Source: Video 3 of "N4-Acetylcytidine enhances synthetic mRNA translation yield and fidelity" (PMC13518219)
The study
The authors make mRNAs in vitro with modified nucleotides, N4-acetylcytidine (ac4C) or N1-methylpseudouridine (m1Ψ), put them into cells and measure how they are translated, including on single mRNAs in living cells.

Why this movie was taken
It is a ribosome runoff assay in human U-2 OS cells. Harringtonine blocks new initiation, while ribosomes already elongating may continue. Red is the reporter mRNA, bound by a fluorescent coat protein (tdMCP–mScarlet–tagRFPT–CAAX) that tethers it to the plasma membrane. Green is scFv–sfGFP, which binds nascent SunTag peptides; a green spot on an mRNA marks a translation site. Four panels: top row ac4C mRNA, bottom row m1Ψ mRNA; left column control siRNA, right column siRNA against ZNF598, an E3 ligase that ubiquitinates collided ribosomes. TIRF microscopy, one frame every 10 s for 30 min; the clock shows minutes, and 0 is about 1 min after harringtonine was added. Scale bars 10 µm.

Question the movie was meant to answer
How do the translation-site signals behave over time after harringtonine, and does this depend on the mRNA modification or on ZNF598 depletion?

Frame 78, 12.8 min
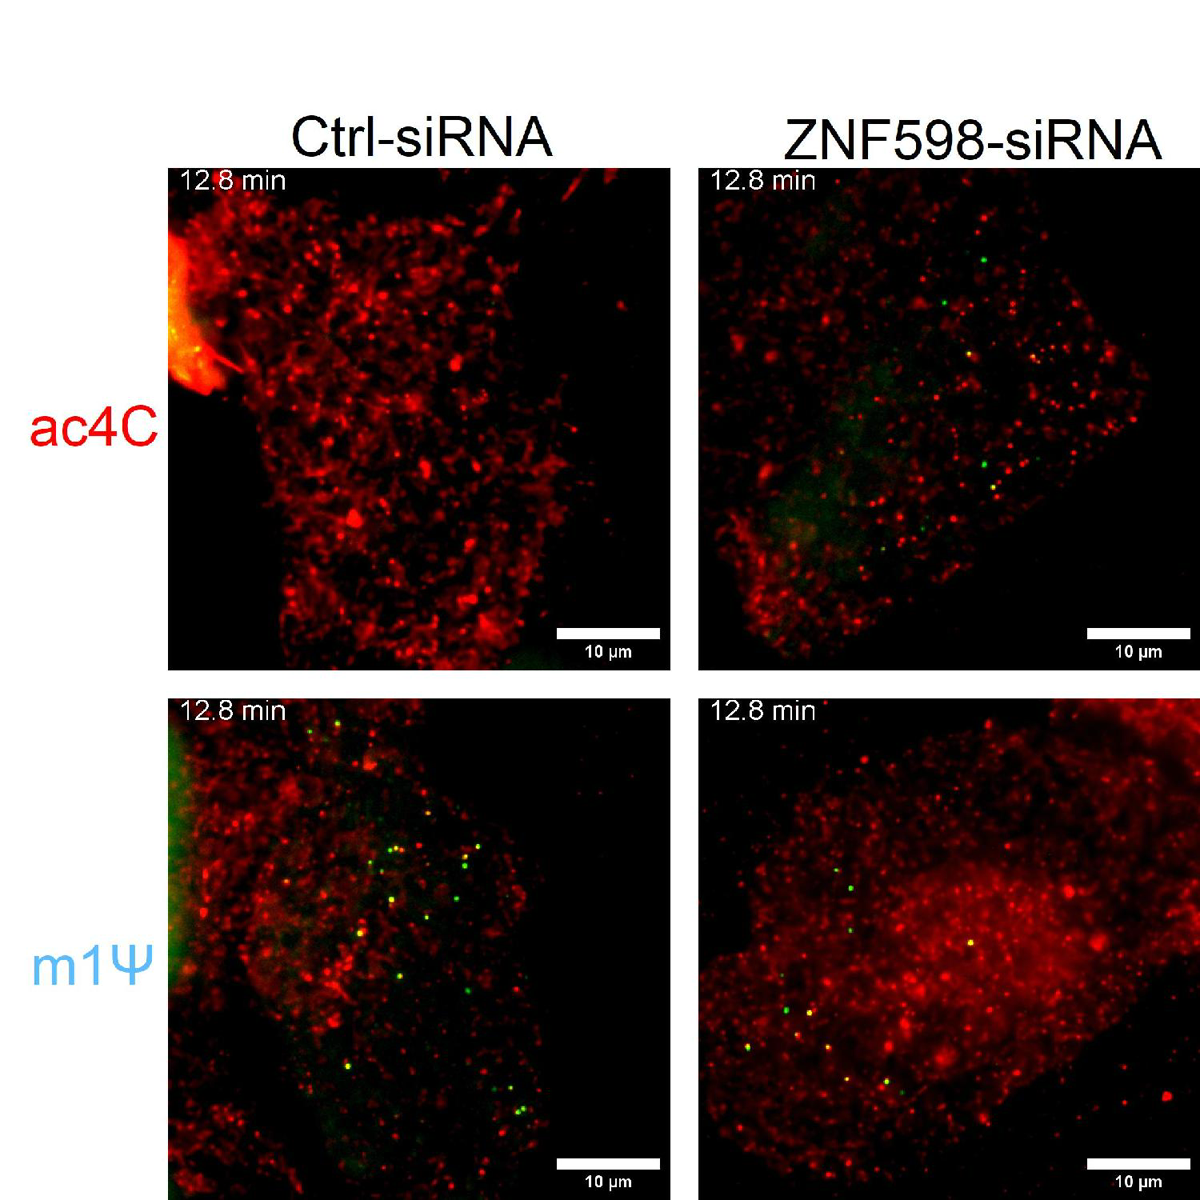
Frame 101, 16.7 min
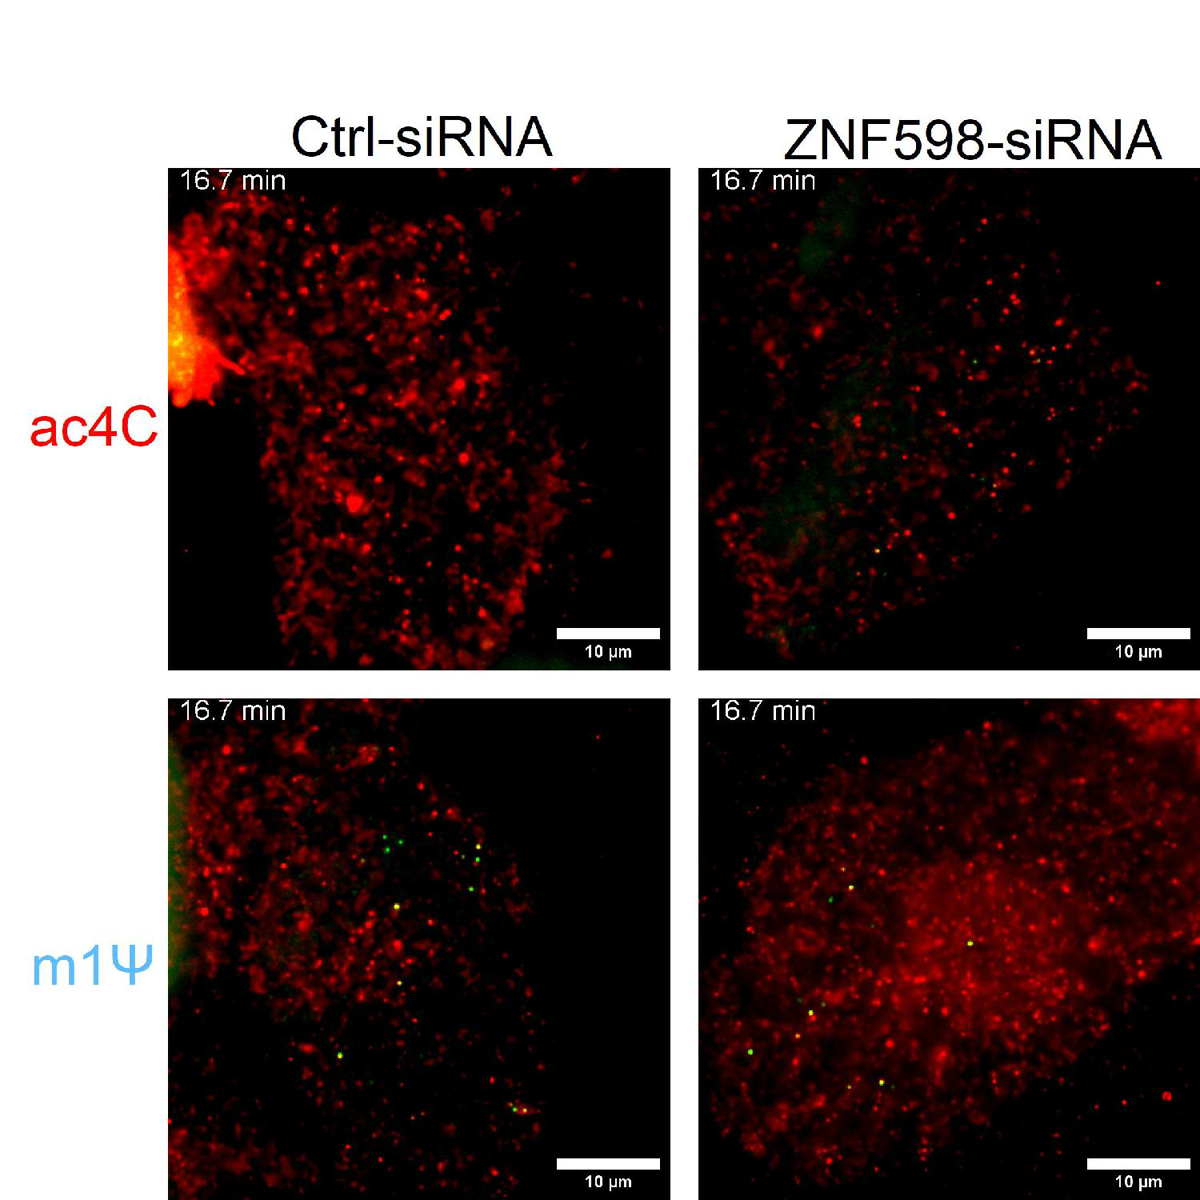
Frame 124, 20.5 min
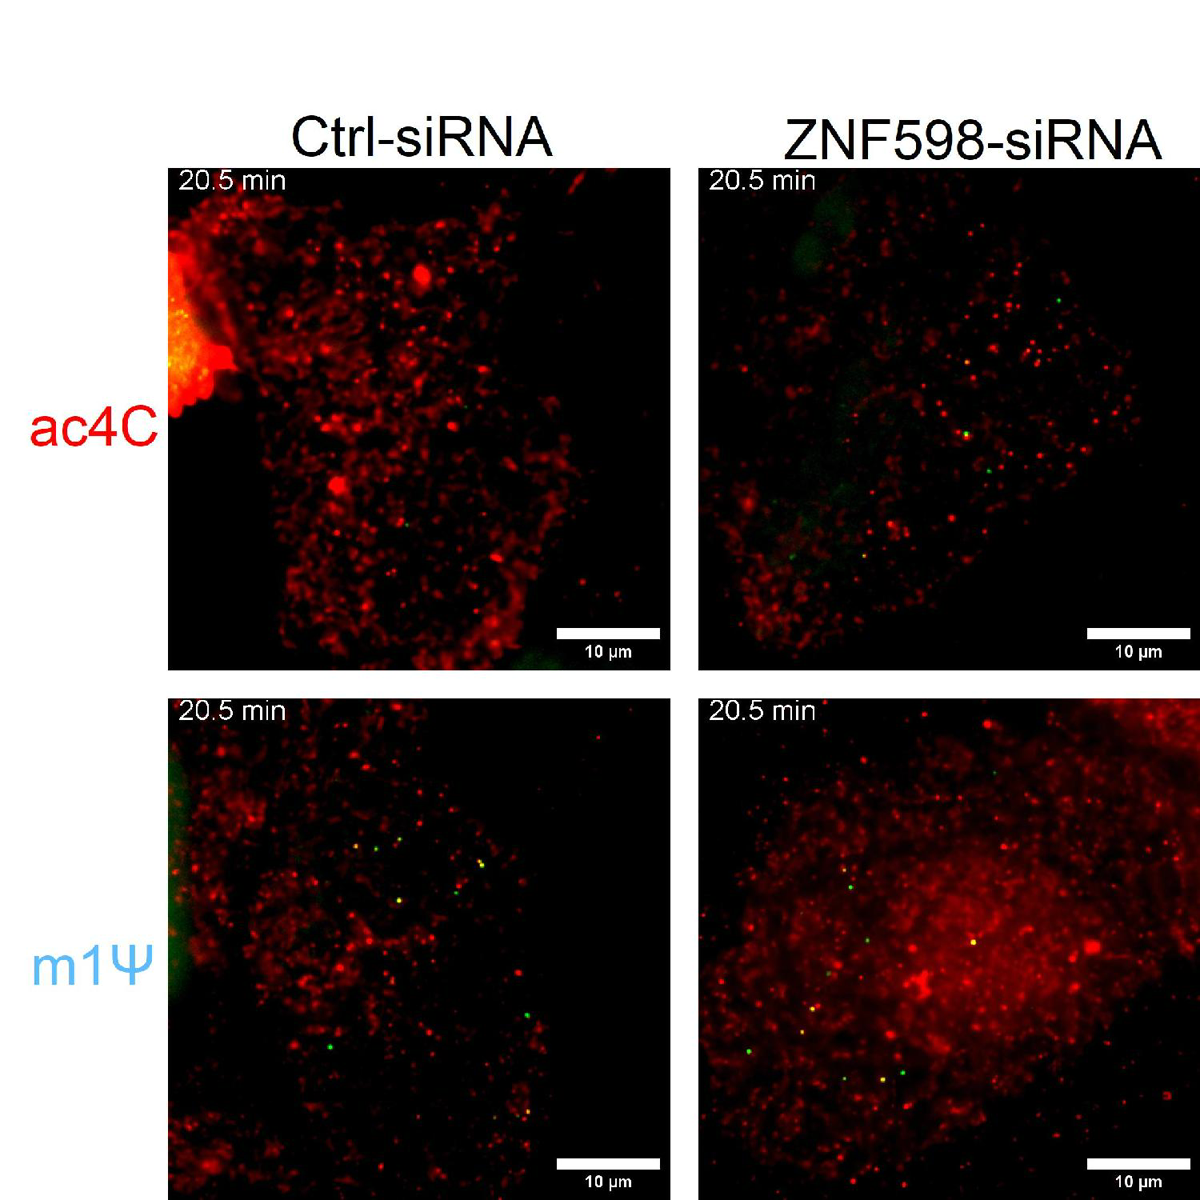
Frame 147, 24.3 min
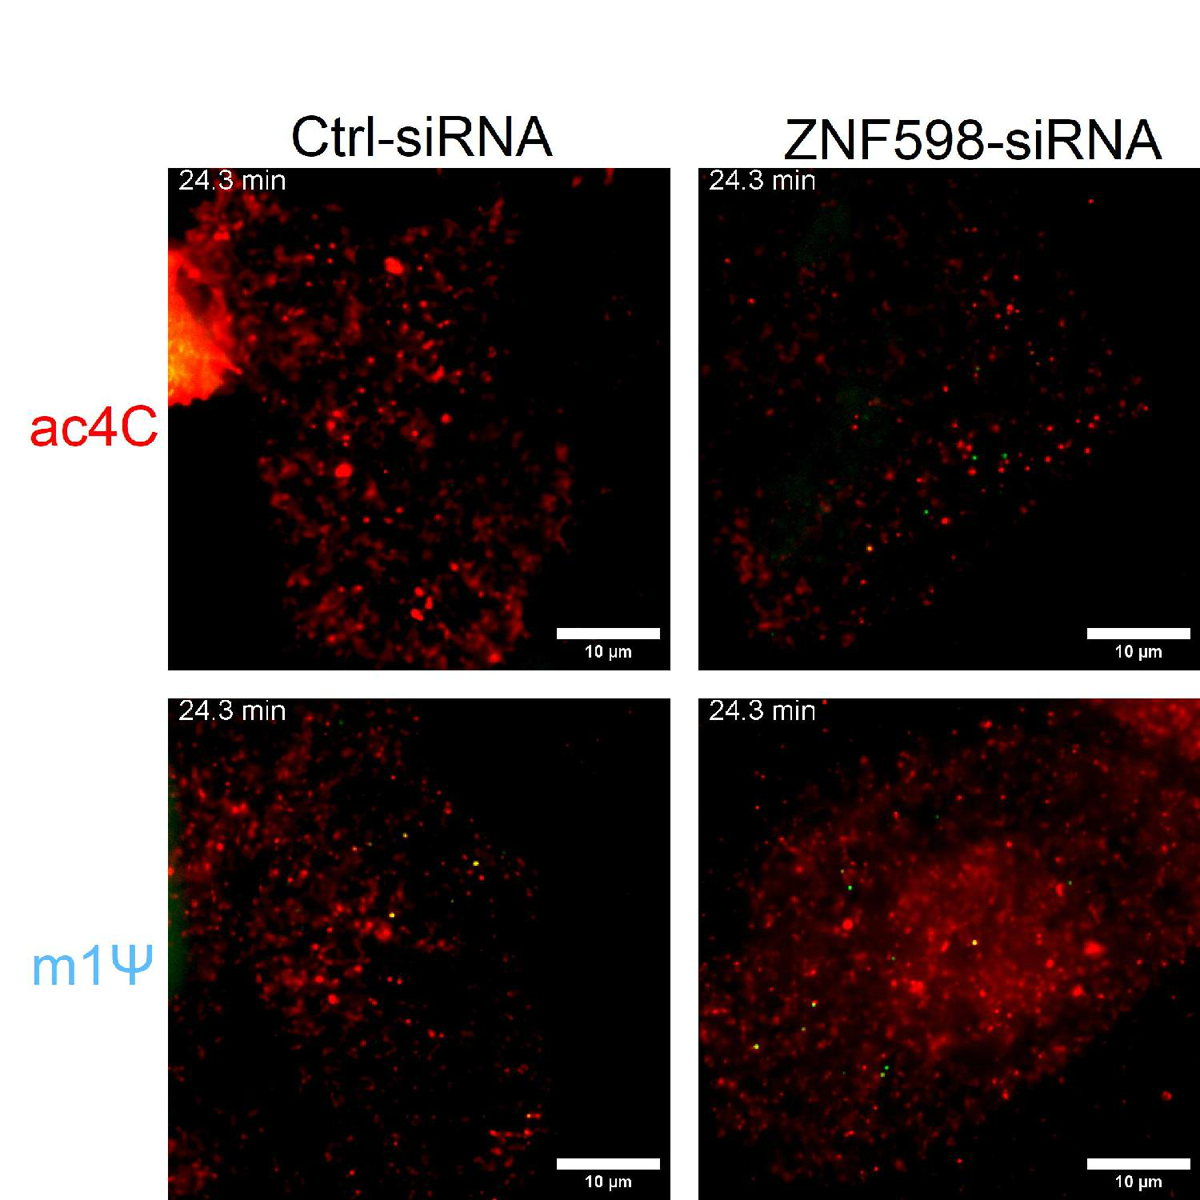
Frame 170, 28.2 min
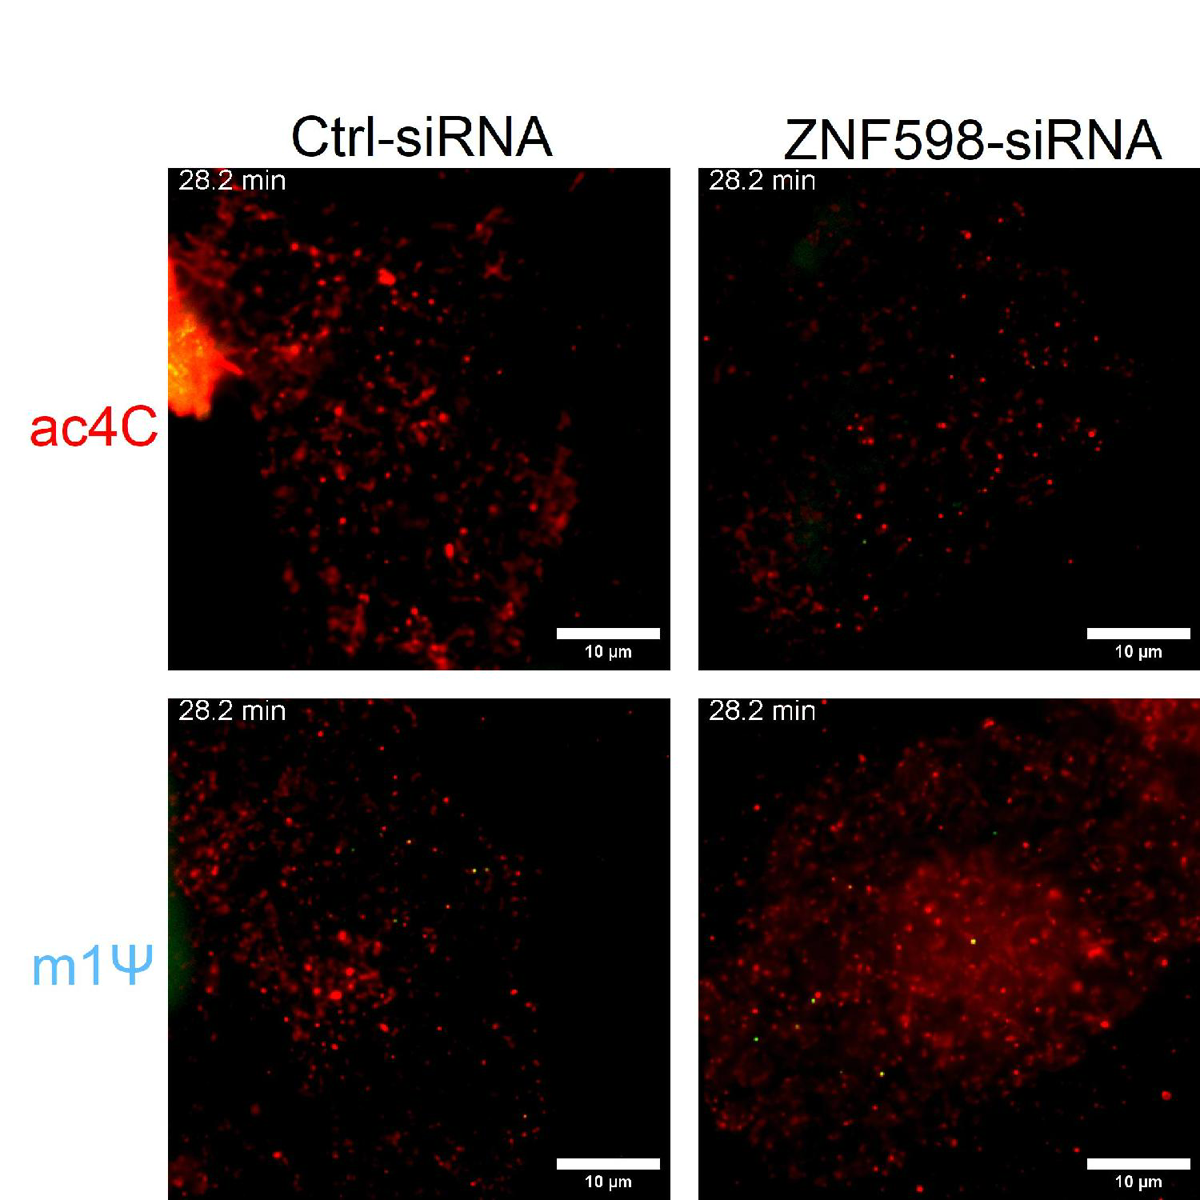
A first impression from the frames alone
Neighbouring m1Ψ mRNAs in one cytoplasm empty more than 15 min apart. Some sites empty from about 8 min, while others in the same cell stay bright past 20 min and then fade. All share the drug, the scFv pool and nearly the same illumination, so the difference probably lies in the individual mRNA or its ribosomes. Candidates (inference) are the number or position of collided ribosomes, molecule-to-molecule differences in modification or damage from synthesis, or local access to rescue factors. Other work found that stall-prone mRNAs attract ZNF598 and may be damaged, but this movie cannot show that.

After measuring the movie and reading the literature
Neighbouring m1Ψ mRNAs clear their ribosomes at different times
In one cell, identical modified mRNAs a few micrometres apart lose their nascent-protein signal up to about 14 minutes apart after new translation is blocked; this resembles mRNA-to-mRNA variation already described, and chance differences in ribosome loading could explain much of it.

What counts against the claim comes first. The difference of more than 15 min between m1Ψ mRNAs rests on 2 of 45-55 site pairs at the 25% level, and both need an early site whose track runs through a crowd of other spots. The cause the reader proposes, a property of the individual mRNA or its ribosomes, cannot be tested in this movie: there is no ribosome count, puromycin step or collision marker.

What is seen is narrower. Harringtonine stops new ribosomes from starting, so each green nascent-chain spot should vanish as ribosomes finish. In one m1Ψ control cell, 11 of 38 bright starting sites could be followed to a quarter of their starting signal with the red coat protein still present. They reached it between 8.3 and 27.2 min. Without three crowded tracks, 8 sites remain, spread over 14 min; 5 of 28 pairs differ by more than 10 min, none by more than 15, and all five involve the single latest site. Two such pairs lie about 5 µm apart. Four other early disappearances lose red and green together and are probably mRNAs leaving the membrane. Bleaching is not the main cause, since one site holds steady from 3 to 15 min while others empty.

Does this need differences between molecules? Not clearly. Brighter sites last longer over 67 tracks (rho 0.50), though not significantly among the clean ones. A single-rate simulation with three to six ribosomes per mRNA spans the observed variation (CV 0.36-0.25 against 0.35, or 0.28 without crowded tracks). Some sites of similar starting brightness still differ by over 10 min, 4 of 18 pairs, but three of those include a crowded site. Video 1 shows late sites for m1Ψ and for ac4C (5 of 31 tracks to 30 min), so the spread is not special to m1Ψ.

The source paper scores each mRNA and pools the times as survival curves (Fig. 4d,j, known from text and captions because no figure images were supplied). The passages read do not discuss variation within a cell. The supplements add nothing on runoff in the parts viewed.

The phenomenon is known. Yan et al. 2016 found slow, puromycin-sensitive mRNAs after harringtonine and blamed defects in single mRNAs. A 2025 study with the same assay found a few resistant mRNAs per cell, enriched for ZNF598. What is left is one cell's example on m1Ψ mRNA: real, smaller than claimed, and expected.

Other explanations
1. Loading and position alone at one elongation rate: about 0.3. For and against as above; not excluded.
2. Bleaching or uneven TIRF as main cause: about 0.05. For: cell background 61 to about 2 by 20 min, neighbour cell 119 to 30. Against: steady sites beside emptying ones. May add to late fades. The test of exit time against position in the cell failed (returned no value).
3. Untethering or focus loss: at least 4 early exits; excluded for the 11 by retained red; as whole explanation 0.03.
4. Track-linking errors in crowded areas: could create the two earliest exits and hence the >15 min figure; as explanation of the whole spread about 0.04, since 8 uncrowded sites still span 14 min.
5. Aggregates or several mRNAs in one spot for the latest sites: about 0.03, untested.

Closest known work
Nearest: PMC4889334 (Yan 2016, opened). SunTag runoff on tethered mRNAs in U2OS: about 5-10% stay bright 15 min after harringtonine, puromycin-sensitive, single-site decay shown, attributed to defects in individual mRNAs with 4NQO support. Same phenomenon and idea; not m1Ψ.
PMC12436648 (EMBO J 2025, opened). Same SINAPs assay: about 10% of normal mRNAs resist runoff at 10 min, a few per cell; ZNF598-bound mRNAs run off later; damage proposed. It already does the ZNF598 test the first reader suggests, on a normal reporter.
PMC6816579 (abstract only): modelling of runoff assays.
Left as new: only that similar within-cell spread is visible on m1Ψ mRNA, in 11 sites of one cell.

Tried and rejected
Low-threshold tracking: mixed dim puncta with bright sites and broke links. Censored Gaussian fit: no output; replaced in a check. Scale bar in a check picked up text; corrected to 103 px in a check. Bleaching as main cause: rejected. All early losses as emptying: rejected, four lose red. ">15 min apart" as a secure figure: rejected after crowding and threshold checks. Starting load as complete explanation: undecided. Position-in-cell test: failed. Kaplan-Meier from my tracks: not attempted.

